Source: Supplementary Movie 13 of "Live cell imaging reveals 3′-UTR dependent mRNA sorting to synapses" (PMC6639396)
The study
The authors use MS2 live-cell imaging in cultured rat hippocampal neurons to follow reporter mRNAs with or without the Rgs4 3′-UTR in dendrites, and test what the 3′-UTR, neuronal activity and the RNA-binding protein Staufen2 (Stau2) do to their transport.

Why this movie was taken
Stau2 is known to bind Rgs4 mRNA, so both were filmed together in a dendrite of a 15 days in vitro neuron. The neuron was cotransfected with the MS2+Rgs4 3′-UTR reporter, tdMCP-GFP (binds the MS2 stem-loops and so marks the mRNA) and TagRFPt-Stau2. Three stacked panels show the same field: top, a single channel in inverted grey (dark is signal) with a green arrowhead, apparently the mRNA; middle, the other channel in inverted grey with a magenta arrowhead, apparently Stau2; bottom, overlay, mRNA green and Stau2 magenta. Arrowheads are the authors' marks. Spinning disk microscope; 143 frames about 0.2 s apart, printed clock 0 to 29.196 s; playback 2x real time. Scale bar 10 µm. Which end of the dendrite faces the cell body is not stated.

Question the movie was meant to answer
How do the mRNA and Stau2 signals behave over time in the dendrite, and how do they relate to each other?

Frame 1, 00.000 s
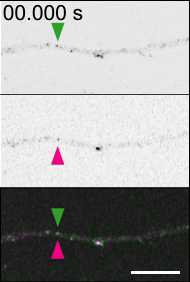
This dendrite moves mRNA as ribonucleoprotein particles (RNPs): transcripts packaged with RNA-binding proteins such as Stau2. In neurons generally, such particles are carried in both directions by kinesin and dynein along microtubules of mixed polarity, with pauses and diffusion between runs, and this supplies distant synapses with mRNA for local translation. tdMCP-GFP here marks the reporter carrying the Rgs4 3′-UTR, and TagRFPt-Stau2 marks the protein. The test is whether the two travel as one unit, since particles that merely lie close together should separate once one moves.

At the start, reporter mRNA is spread along the shaft as several discrete puncta over a weaker, grainy signal, which may include free coat protein. Stau2 is fainter and more diffuse, with few distinct particles. The marked mRNA punctum coincides closely with a small Stau2 spot, while a neighbouring mRNA punctum about 3 µm away has no comparably clear Stau2 spot, so detectable Stau2 is not equal on all particles. About 8 µm from the marked particle, both signals concentrate in a bright cluster at the dendrite's edge, with Stau2 compact and mRNA extending around it. This is perhaps a store of several RNPs or an overexpression aggregate. One frame shows only proximity within optical resolution; neither binding nor movement can be judged yet.

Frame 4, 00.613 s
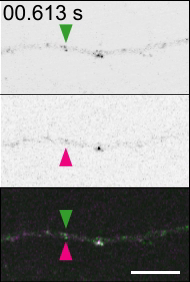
Two mRNPs travel toward each other along the dendrite. The marked one, carrying both reporter mRNA and Stau2, advances about 1.7 µm toward the cluster in 0.6 s (nearly 3 µm/s), while the neighbouring mRNA punctum, still without a clear Stau2 spot, moves about 1 µm the opposite way. Each keeps its direction across successive frames while the cluster stays in place, so dendrite or stage drift cannot explain it. Motor transport along microtubules is the likely cause, perhaps with different motors or tracks of opposite polarity, though so short a path does not rule out diffusion.

Stau2 stays with the marked mRNA during this displacement, which favours a shared particle over chance proximity, but its spot has become faint by the end. The two mRNA puncta now lie side by side across the shaft, still resolvable; this may be passing on separate tracks rather than fusion, and their identities will be harder to follow from here.

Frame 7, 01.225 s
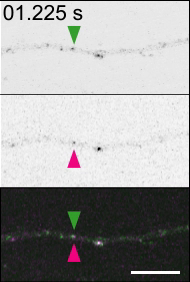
The two mRNPs have passed without merging, and the marked one keeps running toward the cluster with Stau2 aboard. It covers another 1.6 µm in near-equal steps at about 2.7 µm/s, making over 3 µm in one direction in 1.2 s. Diffusion would not hold so constant a heading, so processive motor transport is now much more likely. The speed is at the fast end for dendritic mRNPs (β-actin mRNA in dendrites averages about 1 µm/s during directed runs, PMC9804286), and the motor is unidentified.

Stau2 becomes a distinct spot again and moves with the mRNA, so its earlier faintness was probably noise or focus, not loss of protein. At the end it leads the mRNA by perhaps 0.25 µm, which a short delay between channel exposures could produce.

The neighbouring mRNA, still without clear Stau2, advances roughly 1 µm more in its own direction and is now about 2.4 µm behind. It overlies a weaker resident punctum there, so its last step cannot be measured and a momentary standstill does not show that it stopped. Opposite motion beside a stationary cluster shows the particles are moved individually.

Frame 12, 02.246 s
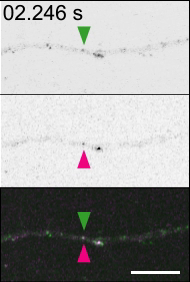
The marked mRNP keeps running toward the cluster with Stau2 aboard, but slows: it holds about 2.8 µm/s for the first 0.4 s, then drops to roughly half that, covering 2 µm in all and ending about 3 µm short of the cluster. Fewer engaged motors, an opposing motor or crowding could each explain this. The lead of Stau2 over mRNA shrinks to near-complete overlap as the particle slows, as expected if the two channels are exposed slightly apart, so it was probably not a real separation.

The neighbouring mRNA keeps going the other way, covering about 2.2 µm in 1 s, and now lies beside a stationary mRNA punctum. A faint punctum stays behind where the two overlapped, so that one was resident. Along the neighbour's path Stau2 stays at background, although its mRNA is about as bright as the marked particle's, so it carries far less tagged Stau2. Fast, directed movement therefore does not require detectable tagged Stau2, although endogenous or dim Stau2 could be present.

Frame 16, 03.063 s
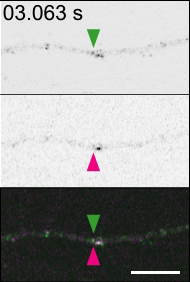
The marked mRNP regains its speed and reaches the edge of the cluster. After one more slow step (about 1.5 µm/s), it runs steadily at roughly 2.6 µm/s, covering 1.9 µm in 0.8 s and ending about 1 µm short of the cluster's centre. The slowdown in the last note was therefore a brief lapse within a run, not the start of arrest; a passing obstacle or a momentary change in motor engagement could cause it, and nothing yet shows the cluster capturing the particle.

Stau2 clearly accompanies the mRNA for the first 0.4 s, then becomes weak and hard to separate from the cluster's far brighter Stau2 signal, so its later absence as a distinct spot cannot be read as dissociation.

The neighbouring mRNA moves about another 0.5 µm, then stays beside the stationary punctum. The two remain resolvable across the shaft, so it has paused alongside without evident fusion, perhaps at a shared docking site.

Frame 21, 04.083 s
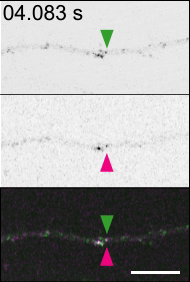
The marked mRNP runs past the cluster without being captured and emerges on the far side, still carrying Stau2. It covers about 2.7 µm in 1 s at a nearly constant 2.7 µm/s and ends about 1.6 µm beyond the cluster's Stau2 core. The cluster stays in place, so it is neither this particle's destination nor an effective barrier to it. The mRNP passes about 0.5 µm to one side, probably on microtubules in the shaft beside the cluster.

Stau2 briefly merges with the cluster's signal, then reappears next to it as a small separate spot, dim at first and distinct by the end, coinciding with the mRNA. This supports the earlier reading that its disappearance was masking, not dissociation. The particle cannot be resolved throughout the passage, so exchange of some mRNA or Stau2 with the cluster remains possible, but the unchanged speed and heading favour one continuous run.

The neighbouring mRNA stays beside its stationary partner, with no sign of departure.

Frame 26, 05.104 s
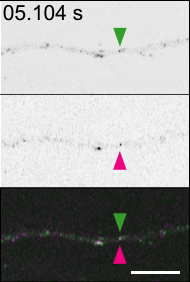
The marked mRNP continues its run away from the cluster as one unit carrying mRNA and Stau2. It covers another 2.7 µm in nearly equal steps, again at about 2.7 µm/s, and ends about 4.3 µm beyond the Stau2 core. That makes roughly 12.5 µm in one direction in 5.1 s with only one brief slowdown, which strongly favours a processive motor on a long or overlapping microtubule path. The direction relative to the soma, and so the likely motor, remains unknown.

Stau2 dims soon after the passage but stays at the mRNA's position and is sharp again at the end, well clear of the cluster. Its fluctuation is probably noise or focus acting on few tagged molecules; loss and rebinding within a second would be less simple. It again leads the mRNA slightly, as expected from an exposure delay at this speed.

The particle now approaches a stationary mRNA punctum under 1 µm ahead. The cluster and the paused neighbouring mRNA stay put.

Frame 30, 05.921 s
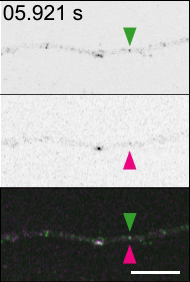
The marked mRNP passes the mRNA punctum in its path and keeps running away from the cluster. It advances about 2 µm in 0.8 s in near-equal steps of roughly 0.5 µm (about 2.5 µm/s), ending about 6 µm beyond the Stau2 core. The two mRNA signals overlap briefly, then the bright particle moves ahead and leaves weak mRNA signal behind. It was therefore neither stopped nor visibly slowed, probably because its track runs beside the stationary mRNA, although a small exchange of transcripts between them could not be resolved.

Stau2 remains at the mRNA's position but loses the sharpness it had at the start, ending at less than half its earlier brightness yet still a resolvable spot above the shaft background. Similar fading has reversed several times in this run, so noise or focus remains likelier than release. Bleaching or a real loss of some Stau2 cannot yet be excluded.

The cluster stays put, and the neighbouring mRNA remains paused beside its partner.

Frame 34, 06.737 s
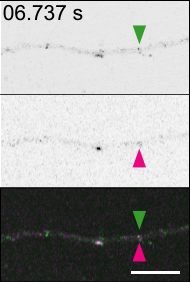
The marked mRNP continues its run along the main shaft, adding about 2 µm in 0.8 s and reaching about 8 µm beyond the cluster's Stau2 core. Its steps stay near 0.5 µm, except for a shorter last one that is still within tracking error. The run now totals more than 16 µm in one direction, so its motors stay engaged, or are replaced quickly, over a path that probably spans more than one microtubule.

Stau2 stays with the mRNA through the interval, varying in brightness, which makes a lasting loss at the end of the last note unlikely. The particle ends level with a weaker mRNA punctum less than 1 µm across the shaft. That punctum has weak Stau2 of its own, which has been at this place since the movie began, so it looks like a resident RNP holding both. The two Stau2 signals blend in the last frame, and the share belonging to each cannot be separated there.

More mRNA puncta lie just outside the shaft, perhaps in a spine or thin side process. The mRNP shows no turn toward them yet. The cluster and the paused neighbouring mRNA stay in place.

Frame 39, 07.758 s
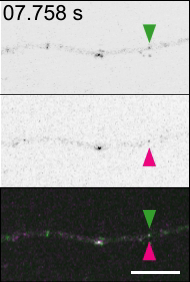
The marked mRNP leaves the weaker mRNA punctum behind and stays on the main shaft with Stau2 aboard. It first takes a short step of about 0.2 µm, then resumes steps of 0.4 to 0.5 µm (about 2.3 µm/s). It covers 2 µm in 1 s and ends about 10 µm beyond the cluster's Stau2 core. Together with the short step that closed the last note, this suggests a brief real slowdown beside that punctum, perhaps from crowding or a momentary change in motor engagement, though tracking error is not much smaller.

Stau2 sharpens into a distinct spot and advances with the mRNA, while the resident punctum keeps its own weak Stau2 behind, so the two signals that blended were separate. The run now exceeds 18 µm, making chance overlap a poor explanation for their association.

The mRNP draws level with the puncta outside the shaft without turning toward them. The cluster and paused neighbour stay put.

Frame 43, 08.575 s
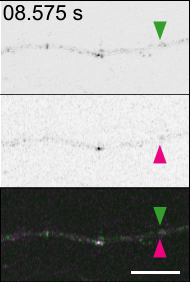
The marked mRNP continues along the main shaft, past the mRNA puncta outside it, without being diverted. It advances about 2.2 µm in 0.8 s: one short step of about 0.2 µm beside those puncta, then steps of 0.6 to 0.7 µm (about 3 µm/s). It ends about 12 µm beyond the cluster's Stau2 core. Another brief slowdown followed by fast recovery fits motors momentarily hindered without leaving their track, though one short step is only weak evidence.

Both signals dim after the first step, to roughly half their earlier brightness, yet faint mRNA and faint Stau2 still advance together along the particle's path. Because they fall by the same fraction, the particle has probably moved out of best focus; release of Stau2 alone would not dim the mRNA. At the end it enters a patch that already held some of each signal, and there neither can be assigned to it from a single frame, so brief docking remains possible. The cluster and the paused neighbour stay put.

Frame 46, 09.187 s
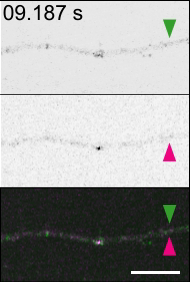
The marked mRNP keeps running along the shaft and overtakes the patch, although both its signals are now faint. It advances about 2 µm in 0.6 s, in near-equal steps (about 3.2 µm/s), to roughly 14 µm beyond the cluster's Stau2 core. The clearest mRNA punctum shifts only a few tenths of a micrometre: the particle comes level with it and then leaves it behind. It is therefore probably a stationary mRNA in the patch, although transfer of some transcripts there is possible.

Weak mRNA and weak Stau2 advance together through the patch, each at about a third of its brightness earlier in the run, and by the end a faint Stau2 spot stands clear of the patch, about 1 µm past the resident mRNA. Co-transport therefore continues, on weaker evidence than before: single frames are ambiguous, and the support comes from the straight, unbroken path of both signals. The cluster and the paused neighbour stay put.

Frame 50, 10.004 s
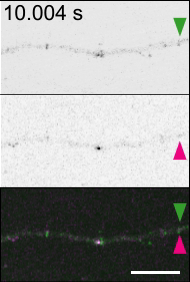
The marked mRNP continues its run beyond the patch with Stau2 still aboard. It advances about 2 µm in 0.8 s: one step near 0.7 µm, then steps of 0.4 to 0.5 µm (about 2.3 µm/s). This takes it roughly 16 µm beyond the cluster's Stau2 core, and the whole path to about 25 µm in 10 s. Its mRNA remains faint, but Stau2 recovers to over two thirds of its brightness earlier in the run and advances step by step with it. The patch's mRNA punctum stays put, now nearly 3 µm behind, so it was a resident that the particle overtook.

This dendrite also carries traffic the other way. A second mRNA appears near the exit edge at about 9.4 s, along the opposite side of the shaft, and by 10 s lies level with the marked particle. The clearest mRNA punctum there is probably this oncoming one, while Stau2 lies on the marked particle's side of the shaft. About 3 µm from the cluster's core, on the side of the paused neighbour, another faint mRNA starts moving toward that neighbour. Neither shows clear Stau2. The cluster and the paused neighbour stay in place.

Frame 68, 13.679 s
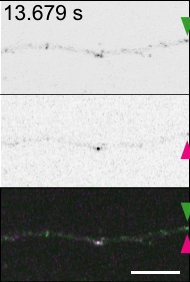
The long one-way run gives way to slower back-and-forth movement, and Stau2 follows the mRNA through every turn. The mRNP advances about 1.3 µm in the first 0.7 s, goes back about 1.7 µm over the next 1.5 s, lingers, then returns by roughly 1.8 µm to the edge of the field, about 18 µm beyond the cluster's Stau2 core. Net progress is only about 0.4 µm/s, against 2 to 3 µm/s before. Shared reversals are stronger evidence for one particle than a shared straight run, since two neighbours would be unlikely to turn together. A separate mRNA sits just ahead at the field edge without taking part. Opposing motors alternating on one particle could produce this, as in reconstituted cargoes carrying both dynein and kinesin (PMC10662051); loose tethering is an alternative.

Meanwhile two mRNAs run the other way without detectable Stau2. The one met at 10 s covers about 8 µm in 3.3 s (2.4 µm/s), past the patch, and reaches the resident RNP beside the outlying puncta at about 13.3 s. The one beyond the cluster moves nearly 5 µm in about 3 s, faint at the end, to within about 1 µm of the paused pair. The marked particle's direction is therefore not the only one in use here. The cluster stays put.

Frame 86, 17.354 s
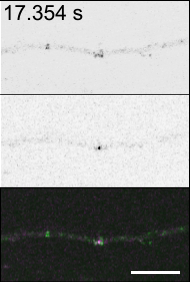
The marked mRNP leaves the imaged stretch of dendrite, so its joint transport with Stau2 can no longer be followed here. At the start it is at the field edge with Stau2, and the authors' marks slide past that edge within about 0.8 s and are gone by 14.7 s. Because both signals head out of the image together, exit is likelier than disassembly, although what happens beyond the edge is unseen.

The reporter mRNA that lay ahead of it at the edge, without clear Stau2, stays behind and creeps inward by about 0.7 µm, to about 1.4 µm inside the edge. It was resolved next to the marked particle before the exit, so it is a separate, loosely held mRNP and not that particle returning.

The mRNA that had run the other way turns back by a little over 1 µm near the outlying puncta at about 14 s and is then lost among them, so it too may carry opposing motors, though its signal is weak. The cluster keeps its compact Stau2 core while the mRNA grains around it shift slightly, with no clear departure. The paused neighbour and its partner stay put.

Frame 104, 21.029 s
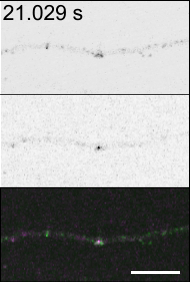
With the marked mRNP gone, most RNPs here are anchored or paused, but fast transport has not stopped. At about 18.0 to 20.0 s a reporter mRNA leaves the resident RNP near the outlying puncta and runs about 6 µm toward the cluster at roughly 3 µm/s, fading about 2 µm short of its core. It shows no detectable Stau2. It starts near where the earlier opposite-moving mRNA was lost, so it may be the same mRNA resuming, though nothing follows it in between. Whether it joins the cluster cannot be resolved. The cluster keeps its compact Stau2 core while the mRNA around it shifts by less than a micrometre. The mRNA near the exit edge holds its position until about 20.4 s, then dims while a weaker signal appears about 1 µm further in.

The paused neighbour and its partner still lie side by side, often blending into one elongated mRNA signal. Partial overlap is likelier than fusion.

Toward the other end of the field, about 7 µm beyond this pair, Stau2 marks one place with only weak mRNA there. It flickers in single frames but has been there since the movie began, and another such place lies about 5 µm beyond the pair. Stau2 has many target transcripts in brain (PMC8657808), so these may be resident RNPs carrying unlabelled endogenous mRNA.

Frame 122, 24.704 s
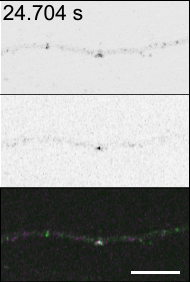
The dendrite holds most of its RNPs in place, but one faint mRNA makes another short run. At about 22.9 to 24.1 s it moves about 3 µm at roughly 2.5 µm/s from a point near the cluster toward the paused pair, again without detectable Stau2. Its starting place, about 3 µm from the core, overlaps resident mRNA, so it cannot be said to have left the cluster. The paused neighbour and its partner can be resolved as two mRNA puncta by the end, so their elongated signal was overlap rather than fusion. They have stayed side by side for about 20 s, which suggests anchoring or a shared docking site. Weak Stau2 lies at the partner's position, where it was before the neighbour arrived, so the arrival did not bring it.

Near the exit edge, an mRNA punctum without clear Stau2 stands out by 22.9 s about 2.4 µm inside the field, then holds its position. A punctum just under 1 µm nearer the edge shifts inward to this place, where weak mRNA signal already lay, so it is probably a short move by a resident mRNP.

The weak Stau2 spot toward the opposite end flickers but remains at its place on average, which supports a stable, mRNA-poor Stau2 particle. The cluster keeps its compact Stau2 core.

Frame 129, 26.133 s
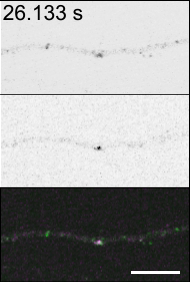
Most RNPs in this stretch of dendrite stay anchored or paused, and no particle makes a resolvable directed run. The cluster keeps its compact Stau2 core with mRNA around it, and the mRNA punctum about 2.4 µm inside the exit edge holds its position, so it is again resident after its short move. The paused neighbour and its partner blend into one tilted, elongated mRNA signal again, with weak Stau2 only on the partner's side. This is a small relative shift or overlap, as before, rather than evidence of fusion.

About 8.5 µm beyond the cluster, at the edge of the shaft near the outlying mRNA puncta, weak Stau2 keeps its place and coincides with a reporter mRNA punctum, as it has throughout the movie. This is probably a docked RNP containing both. Overlap without joint movement is weaker evidence for association than the marked particle's long run and shared reversal, but about 26 s at one place within optical resolution makes a passing coincidence unlikely. The low signal also means that Stau2 cannot be ruled out on the other resident mRNAs.

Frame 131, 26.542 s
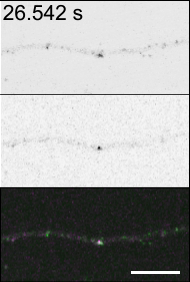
The resident RNPs keep their places through a single frame, at 26.337 s, in which both the mRNA and Stau2 signals vanish. The whole dendrite disappears at once, without leaving a blur, and returns in the same arrangement in the next frame, so this is a missed exposure, not disassembly. The cluster still has its Stau2 core, the mRNA punctum inside the exit edge has not moved, and the paused neighbour and its partner still lie together across the shaft.

The weak Stau2 spots flicker: the one near the outlying mRNAs is indistinct in this frame, while one about 7 µm beyond the paused pair is visible with only faint mRNA at its position. Both have held the same places since early in the movie, so such single-frame changes are noise on few tagged molecules rather than loss or return of protein.

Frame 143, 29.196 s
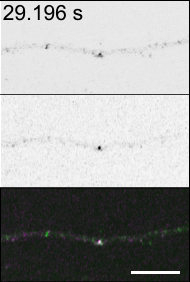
The dendrite ends the movie with its remaining RNPs anchored or paused: none makes a directed run in the last 2.7 s. The cluster keeps its compact Stau2 core with mRNA around it. The paused neighbour and its partner remain together as one tilted mRNA signal. The neighbour's side is now about a third brighter than just after it docked, while its partner has not changed, so it may have gained mRNA, although more coat protein or better focus could contribute. The mRNA near the exit edge fades after about 27 s and signal ends roughly 0.5 µm nearer the edge, a small shift at most.

The weak Stau2 about 8.5 µm beyond the cluster stays with its reporter mRNA, as expected of a docked RNP holding both, and the Stau2 spot beyond the paused pair stays with little mRNA.

Overall, the marked particle's long run and shared reversal are the best evidence that Stau2 and Rgs4 3′-UTR mRNA travel as one unit. The neighbour and three later mRNAs ran the opposite way without detectable Stau2, so visible pairing is not universal, and neither observation tests whether Stau2 is required.

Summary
Dendrites supply distant synapses with mRNA packaged in RNPs, which motors carry along microtubules in other studies. Here one RNP containing Rgs4 3′-UTR reporter mRNA and Stau2 ran in one direction for about 25 µm in 10 s (roughly 2.5 µm/s), with brief slowdowns. Its steady heading favours processive motor transport, although neither motors nor microtubules were labelled. It bypassed a stationary mRNA–Stau2 cluster at about 3–4 s without capture, dimmed in both signals at about 8.4–9.4 s, moved back and forth by about 1.7 µm between 10 and 13.7 s, and left the field by 14.7 s. Other mRNAs moved the opposite way without detectable Stau2: a neighbour that passed the marked RNP at about 0.6–1.2 s and settled beside a stationary mRNA by about 3 s, and fainter ones at about 9.4–13.5 s (two), 18–20 s and 23–24 s. The remaining RNPs stayed mostly anchored or paused, so fast two-way transport and long-lasting residence coexist in this dendrite.

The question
The movie answers the question clearly for one particle and partly in general. mRNA and Stau2 coincide at 0 s, move together to the cluster, reappear together beyond it by 4.083 s, and stay paired for the whole run. Between about 8.4 and 9.4 s single frames are ambiguous, but both signals continue along the same path, dimming by similar fractions. From 10 to 13.7 s Stau2 turns back and forward with the mRNA, which chance overlap would hardly produce. Stau2's repeated dimming is therefore probably noise, focus or masking. Association also appears at rest: a docked RNP about 8.5 µm beyond the cluster holds weak Stau2 and mRNA throughout, and the stationary partner of the paused neighbour has weak Stau2. Pairing is not universal, since several moving mRNAs lack detectable Stau2 and some resident Stau2 has little reporter mRNA. In fixed counts elsewhere, about 48% of such reporter particles contained tagged Stau2, against about 31% for a control RNA (PMC8657808). The movie shows joint travel, but cannot test direct binding or whether Stau2 is required.

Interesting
First, the RNP with clear Stau2 runs one way first, while four mRNAs without detectable Stau2 run the other way. The neighbour is as bright in mRNA as the marked RNP, so its lack of Stau2 is fairly certain; the other three are faint, so theirs is less so. Any link between Stau2 and direction is a guess from one paired particle, which itself reversed. Counting many particles with endogenously tagged Stau2, with the soma's side known, and Stau2 knockdown could test this.

Second, the neighbour settles beside a stationary mRNA, and the pair persists for about 25 s while the neighbour's side grows about a third brighter. This may be a docking site that collects mRNA, perhaps near a synapse. Prolonged pairing is certain; collection is a guess. Synaptic markers, two-colour mRNA labelling and longer imaging could distinguish docking from chance or fusion.

Third, the cluster keeps a compact Stau2 core while the surrounding mRNA shifts, and the marked RNP bypasses it. It could be an RNP store or an overexpression aggregate. Its persistence is certain; its nature is unknown. Photobleaching would test exchange, and endogenous-level labelling, single-molecule FISH and synaptic or P-body markers could test its identity.

